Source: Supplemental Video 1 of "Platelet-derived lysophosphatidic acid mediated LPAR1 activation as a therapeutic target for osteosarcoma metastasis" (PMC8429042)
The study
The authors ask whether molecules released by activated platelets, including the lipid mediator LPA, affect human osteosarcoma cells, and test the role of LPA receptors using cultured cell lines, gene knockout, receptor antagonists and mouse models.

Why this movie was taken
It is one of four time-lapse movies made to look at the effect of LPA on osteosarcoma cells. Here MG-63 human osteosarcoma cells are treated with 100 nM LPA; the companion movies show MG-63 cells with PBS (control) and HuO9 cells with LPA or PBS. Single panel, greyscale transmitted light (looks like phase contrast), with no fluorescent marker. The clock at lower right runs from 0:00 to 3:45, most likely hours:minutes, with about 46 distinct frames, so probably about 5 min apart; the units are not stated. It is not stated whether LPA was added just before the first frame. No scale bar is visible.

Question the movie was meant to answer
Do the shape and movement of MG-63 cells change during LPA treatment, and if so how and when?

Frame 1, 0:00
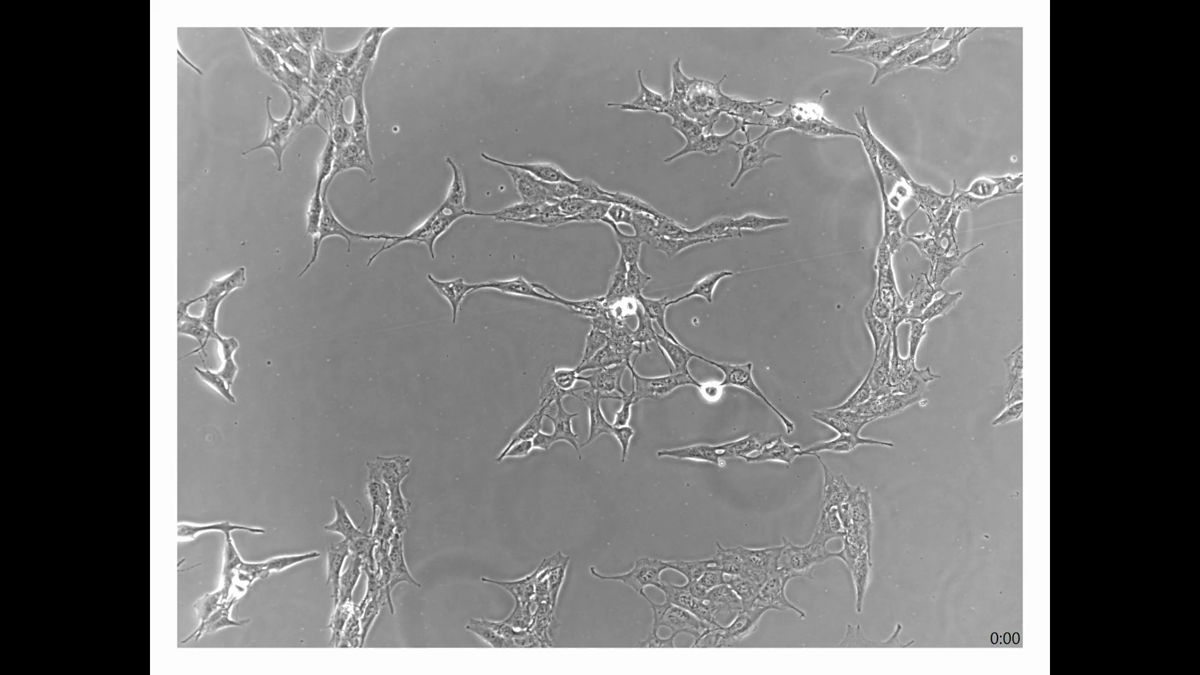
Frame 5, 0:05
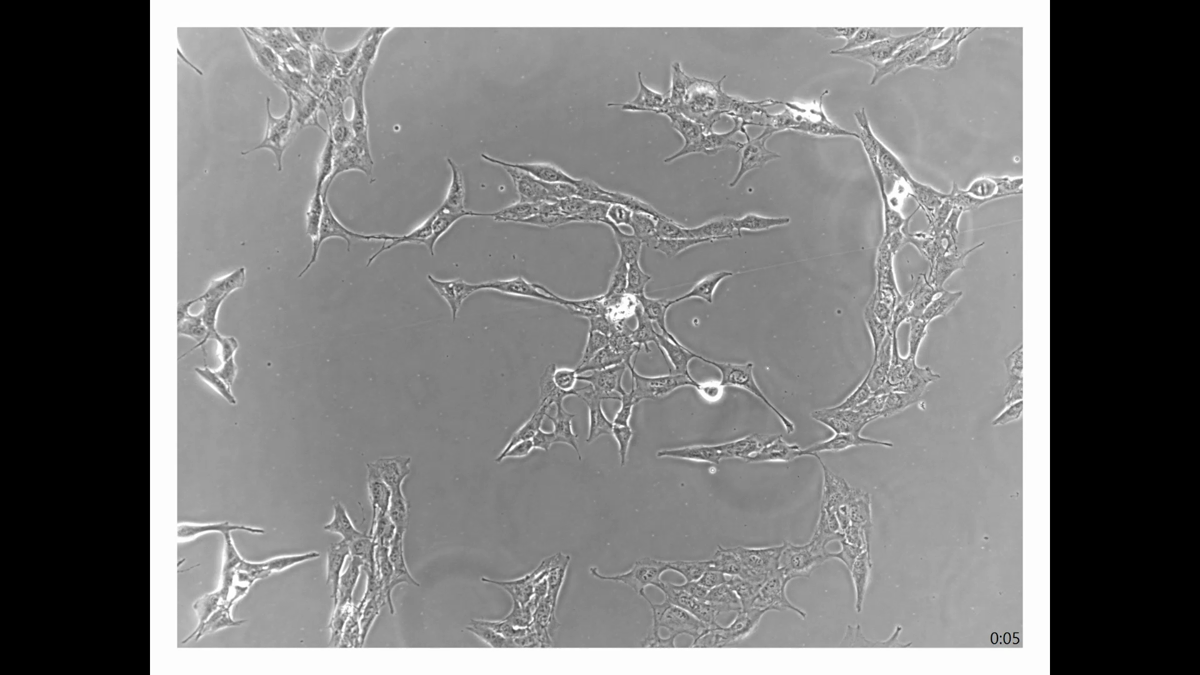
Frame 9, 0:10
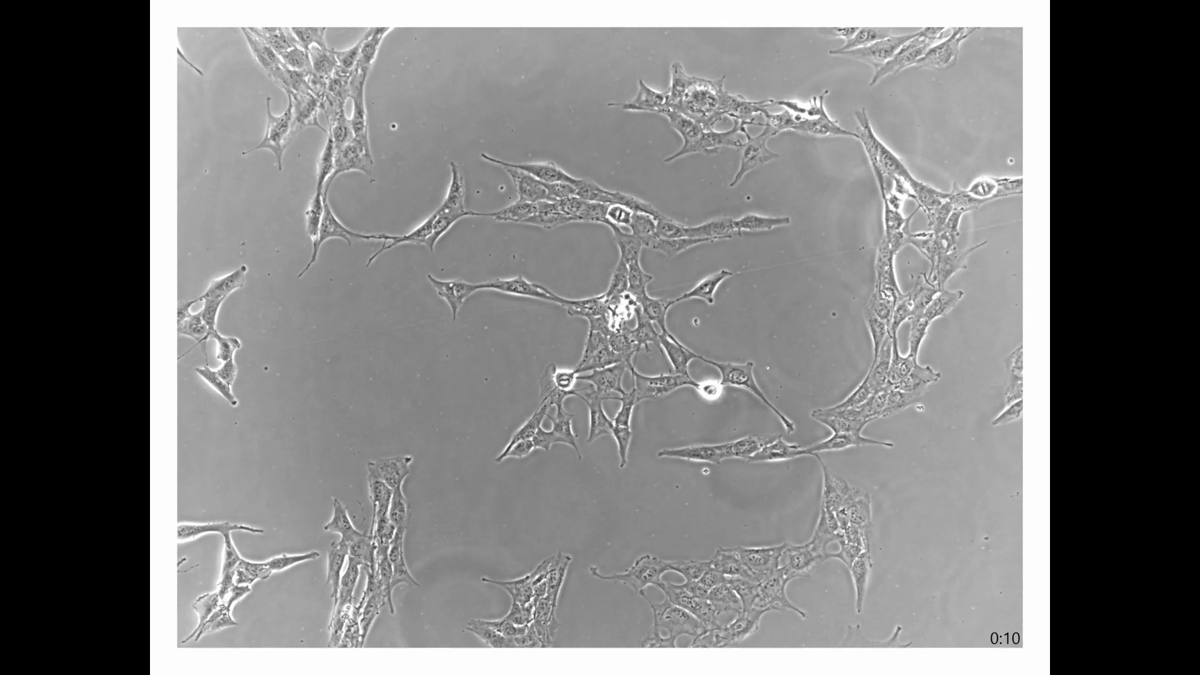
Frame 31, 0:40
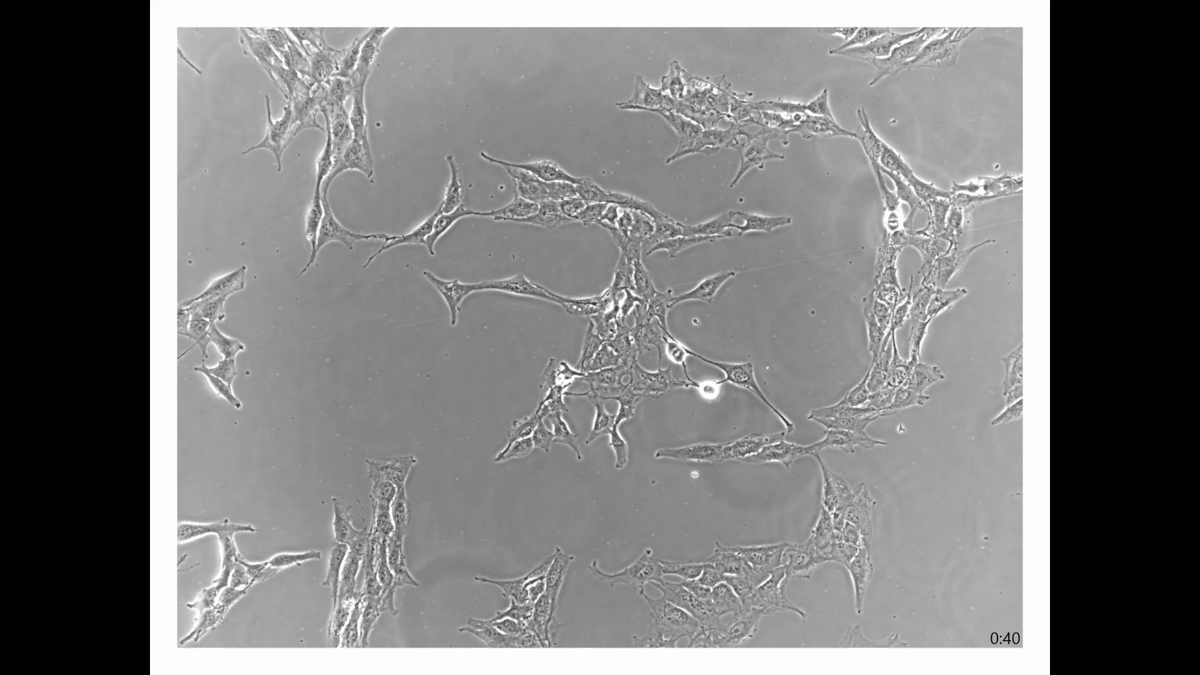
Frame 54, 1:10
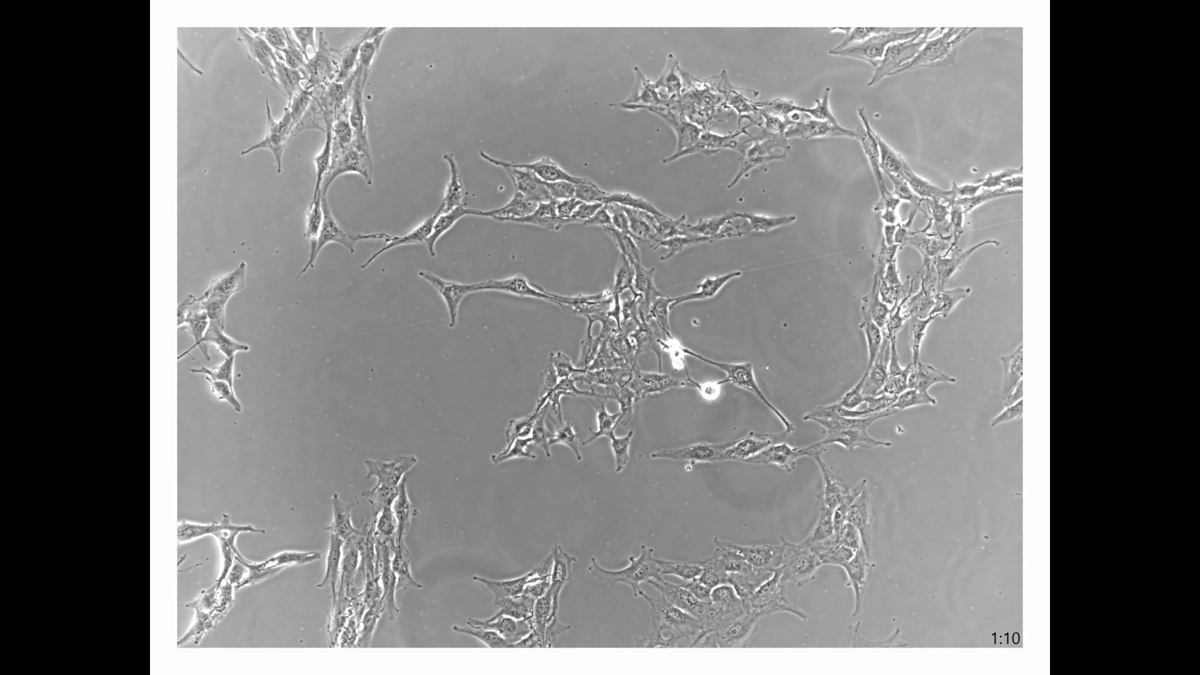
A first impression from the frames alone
Island gaps first close, then reopen beyond their starting size: spreading followed by contraction. Seen: the main gap in the upper right island shrinks to a remnant by 0:40, reopens from about 0:45, and becomes a ring of narrow cells by 1:40-1:50, while outer tips hold. Known: in other cells LPA can activate Gi-Rac protrusion and G12/13-RhoA-ROCK contraction, and RhoA contraction often appears within minutes. Inference: a contraction delayed by about 45 min is late for a simple acute RhoA response. It could reflect receptor switching, loss of the LPA signal, a secondary secreted factor, or slow drift in pH, temperature or light exposure. The notes report that the PBS field lacks this sequence, but there is only one field per condition.

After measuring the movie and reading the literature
Gaps between cancer cells close, then reopen
In one movie of bone-cancer cells given the lipid LPA, 3 of 8 inspected holes between cells clearly shrank over about 30-45 minutes and then reopened, but only one grew beyond its starting size, and a cell beside that hole later rounded up to divide.

The tests that would decide cause cannot be run on these files: there is one LPA field, one PBS field, no baseline before addition and no inhibitor. What follows is description.

When serum-starved MG-63 cells meet LPA, do they simply contract, or spread first? The first reader saw a hole in one island close and reopen. It does. The main hole shrinks as neighbours push flat edges inward, to about 130 px2 at 40-45 min from 330-490. It turns within one or two frames, passes its starting area by 60 min and reaches about 840 px2 at 80 min. Drift is negligible.

How general is it? I inspected 8 gaps in this movie. Three clearly close and reopen: the main one, A and D. One does so weakly, one closes without obvious early reopening, two persist, and one is cut by the frame edge. Only the main gap exceeds its starting size. Field-wide measures show no reversal, although they are insensitive to small gaps.

A neighbour changes the reading of the late ring. A large mottled cell in the hole's wall pulls in at 105-115 min, rounds, and divides by about 155 min. Much of the 1:40-1:50 ring is thus mitotic rounding; a similar cell behaves likewise in PBS. The turn at 45-50 min is too early for this.

Later, LPA-treated MG-63 cells draw into bright bodies with thin processes. The bright fraction rises 1.33-fold from the first frame, against 1.08-fold in PBS. Against a general LPA effect, HuO9 cells brighten more in PBS than in LPA. The one measured PBS gap shrinks gradually without reopening, so closing alone is not specific to LPA. HuO9 cells are scattered and cannot test the gap sequence.

The paper mentions filopodia, and its Fig. S4 pictures late contraction in a second LPA field. I found no mention of the reversal. The nearest paper opened describes A431 colonies in which LPA gives lamellipodia, then loss of adhesion, then dispersal; fibroblasts contract within 30-60 min assays. A 45 min turn is therefore not clearly anomalous. What is left as new is the timed gap reversal in MG-63, from three gaps in one movie.

My conclusion: a real reversal in some gaps, most likely spreading before an LPA-associated contraction, exaggerated later at the showcased hole by a dividing neighbour. That LPA causes it, and how, is untested. Replicate LPA and PBS fields with a baseline, and ROCK or LPAR1 inhibition at 30 min, would decide.

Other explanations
1) Mitotic rounding of the large cell beside the main gap. For: it retracts at 105-115 min and divides by about 155; a similar mottled PBS cell rounds at about 125 min and leaves more open space. Against: the turn at 45-50 min is about an hour earlier; A and D turn with no mitosis seen beside them at the time. Probably much of the ring after 1:40; about 15% as sole cause of the main-gap reopening.
2) Ordinary rearrangement within islands. For: one PBS gap closes, another opens; only 3 of 8 LPA gaps clearly reverse; no field-wide reversal. Against: turns clustered at about 30-60 min; later contraction stronger than in the PBS field. About 30%.
3) Drift in pH, temperature, light or focus. For: no pre-addition baseline; a step at 75-80 min in all movies; HuO9 cells brighten in PBS. Against: MG-63 PBS brightness nearly flat; the reversal precedes the step. About 10%.
4) Segmentation or halo artefact. Against: zooms and two measurements agree for the main gap, A and D. Under 5% for the main gap; it could explain B.
5) LPA breakdown ends spreading (PMC4196730, PMC5665449, abstracts only). Against: contraction increases after 90 min. About 10%; untested.
The percentages overlap, since causes can act together.

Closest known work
NEAREST OPENED: PMC2938436 (passages). It summarises earlier A431 work (Jourquin et al. 2006, not opened): LPA stimulates lamellipodia, then lowers cell-cell adhesion, then enhances migration and colony dispersal. Same: ordered protrusion then separation in serum-starved colonies, 4 h dispersal assay. Differs: epithelial cells, micromolar LPA in the experiments read; no gap reversal in what I read.
PMC8429042 (source, opened in passages): same cells and dose; late contraction pictured in S4; no two-phase description.
PMC8191289 (opened, passages): fibroblasts contract in 30-60 min assays with 0-50 uM LPA, through ROCK, MYPT1 and myosin; no preceding spreading described.
PMC4196730, PMC5665449 (search abstracts only): melanoma cells degrade LPA. PMC10889543 (search abstract only): LPA induces CCN1 at 2-4 h in PC-3 cells, too late for a 45 min turn.
LEFT AS NEW: only the timed closing and reopening of interior gaps in MG-63 islands (3 of 8 gaps, one movie).

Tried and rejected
Whole-field texture area: rises steadily, confounded by halos and contrast. Smooth area in fixed hulls: no reversal, but insensitive to small gaps; reported as against, not as a clean null. Texture-threshold gap segmentation: shows reopening, barely shows closing. Replaced by hand ellipses plus watershed, which share hand-set centres and so are not fully independent; the watershed leaks where halos break (B at 105 min, PBS gap at 15 min). Bright fraction as a general LPA mark: rejected, since HuO9 PBS rises more than HuO9 LPA.

